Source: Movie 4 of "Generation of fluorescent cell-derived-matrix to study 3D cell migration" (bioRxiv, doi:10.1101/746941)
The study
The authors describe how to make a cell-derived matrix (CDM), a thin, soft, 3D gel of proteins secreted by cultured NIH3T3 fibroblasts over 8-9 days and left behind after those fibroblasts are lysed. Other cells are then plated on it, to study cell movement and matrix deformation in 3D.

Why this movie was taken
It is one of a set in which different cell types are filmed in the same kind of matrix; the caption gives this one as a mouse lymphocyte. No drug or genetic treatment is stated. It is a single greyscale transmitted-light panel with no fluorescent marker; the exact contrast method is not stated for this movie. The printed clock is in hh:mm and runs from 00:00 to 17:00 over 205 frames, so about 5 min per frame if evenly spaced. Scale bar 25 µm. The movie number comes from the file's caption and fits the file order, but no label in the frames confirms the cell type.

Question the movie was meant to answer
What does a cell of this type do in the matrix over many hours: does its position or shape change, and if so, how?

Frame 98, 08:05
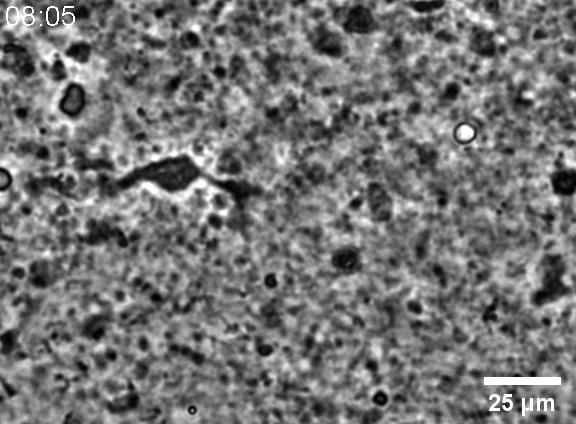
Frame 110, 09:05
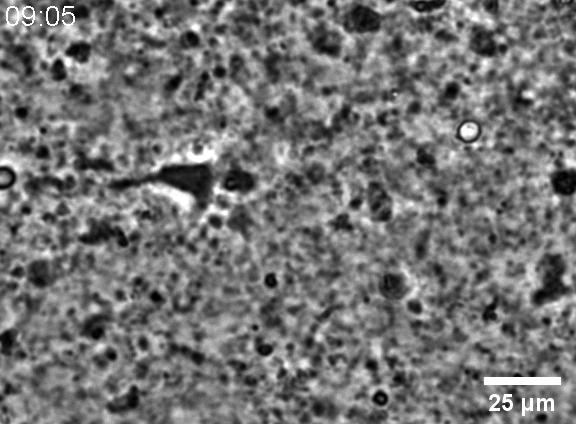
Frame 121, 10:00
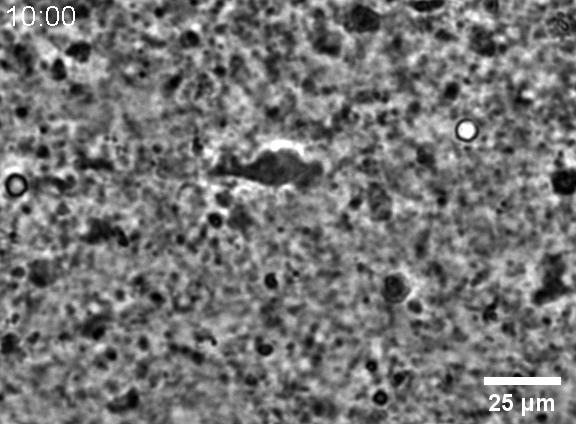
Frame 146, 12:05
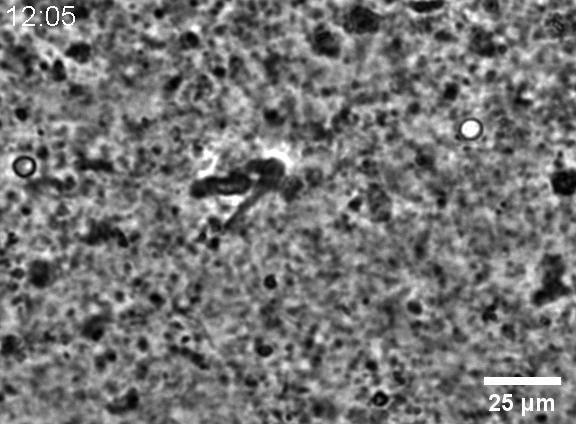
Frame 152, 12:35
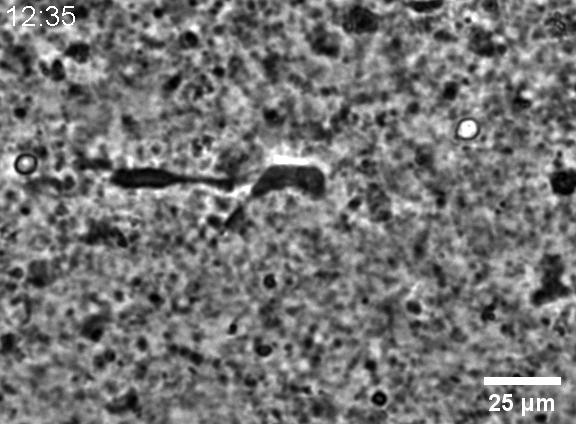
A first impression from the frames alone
A migrating cell rounds up and very probably divides inside the fibroblast-derived matrix. Seen: the tailed cell withdraws both ends, becomes a smooth sphere about 15 µm across by 10:40, and is two bodies of about 12 µm each by 10:50. Established: mitotic cells usually round and de-adhere before cytokinesis, and two 12 µm spheres hold roughly the volume of one 15 µm sphere. Inference: this is division during migration, so the later movie follows a sister pair. The background does not mention division, and a dividing, adhesive, long-tailed cell bears on whether this is a primary lymphocyte, a lymphoid line or another cell type.

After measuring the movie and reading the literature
A crawling cell divides inside the matrix
In one movie of one cell in a fibroblast-made matrix, the crawling cell pulled in its ends, became a ball, and was two similar-sized cells one frame later, both of which then stretched out and moved; this looks like ordinary division, which the paper does not mention.

What cannot be tested comes first: the file has no DNA or membrane marker, so chromosome segregation and abscission are inferred, and this is 1 split in 1 cell in the only lymphocyte movie.

What is seen is clear. Around printed time 10:00 a tailed, crawling cell draws in its front lobe and then its tail. At frame 129 it is a smooth disc 15.3 um in equivalent diameter. One frame later it is two bodies, and at frame 131 a bright gap separates two traced outlines of 114 um2 each. Treated as spheres, the two bodies hold 0.82-0.98 of the parent's volume, depending on the frames compared. Cruder thresholding gives less equal areas (116 and 91 um2), so the bodies are best called similar. No splice or jump is found. Both respread and are visible as separate cells to the end, with some overlaps.

The serious rival is that two cells were there earlier. Frames 78-90 do look double, so 1 of 2 double-bodied episodes in this movie did not yield two lasting cells. Circularity does not settle it: 0.84 at frame 86 against 0.85-0.86 at 128-129. What does favour division is that frame 86 has an internal edge and an axis ratio of 1.36, against 1.12-1.13 for the disc; that the satellite shrinks and one body remains from frame 91; and that two roughly spherical 12 um cells should not project as a smooth 15 um disc. A landed floating body is unlikely because the other body halves in estimated volume. I put division at 93%.

A HeLa cell in Movie 3 rounds and splits in the same order (1 of 5 other movies). None was seen in the other four, which were sampled sparsely.

The paper does not report the event; its text names cell division only as a possible use. The last panel of Fig. 4c matches frame 150 by eye, after the split, so the pair is printed with one arrow and no comment. The figure implies about 3 min per frame against 5 min on the movie clock, so durations are uncertain.

The biology is ordinary. Division of single cells in 3D collagen, with a round and an elongated mode, is described and counted in PMC4872764, and migration of daughters in PMC10553821. What is left as new is only the setting. The practical value is a caution: tracks after frame 129 probably belong to daughters. The cell's identity remains open.

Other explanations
1. Two cells already present, separating at 130 (about 4%). For: frames 78-90 look double, one body about 10-11 um with its own dark rim; circularity at frame 86 is 0.84. Against: frame 86 shows an internal boundary and axis ratio 1.36, neither seen at 129; the satellite shrinks to about 6-8 um at 88-90 and one body remains from 91, with one lens-shaped interior at 95-105. That the satellite was a bleb or folded lobe is inferred. 2. A floating round body landed beside the cell (about 1%). For: such bodies drift in this field and the left body is refractile at 130-139. Against: the right body alone falls to about half the earlier estimated volume, and the left respreads and crawls. 3. Large bleb or fragmentation (about 2%). For: the cell makes lobes throughout. Against: similar sizes, and both bodies remain and move for 74 frames. 4. Splice or repeated frames (<1%): not supported by a check.

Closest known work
Nearest opened: PMC4872764 (targeted passages): live division of single cells in 3D collagen, including mouse embryonic fibroblasts, with a 'round' mode (aspect ratio <1.1) and an 'elongated' mode; >75% of HT1080 elongated. Same: a protrusive cell dividing in a 3D matrix; traced aspect ratio here is 1.04-1.09, the round mode (1.12-1.13 by the other segmentation, just outside their cut-off). Left as new: only the setting, a cell labelled lymphocyte in cell-derived matrix, n = 1. PMC10553821 (opened): mesenchymal cells in mouse skin divide and daughters migrate rapidly for about 3 h; labelled and counted. PMC9395190 (opened, targeted passages): same group's follow-up on 3T3 migration in this matrix; no dividing cell or lymphocyte in the hits. PMC3880260 (abstract only): 44 mouse B-lymphocyte founders and 631 progeny tracked in vitro. PMC7614879 (abstract only): mitotic rounding, retraction fibres, respreading.

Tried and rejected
First threshold segmentation lost the refractile half of the left body and gave 58 v 81 um2; replaced by traced outlines. Circularity as a test of one cell against two: weak, because frame 86 of the look-alike scores 0.84 against 0.85-0.86; axis ratio separates them but was chosen after seeing this. Total dark area: no discrimination. Rounding duration or mitotic size as evidence of cell type: rejected, as clocks disagree and no reference cell was measured. Landing floater, bleb and splice considered and judged unlikely.

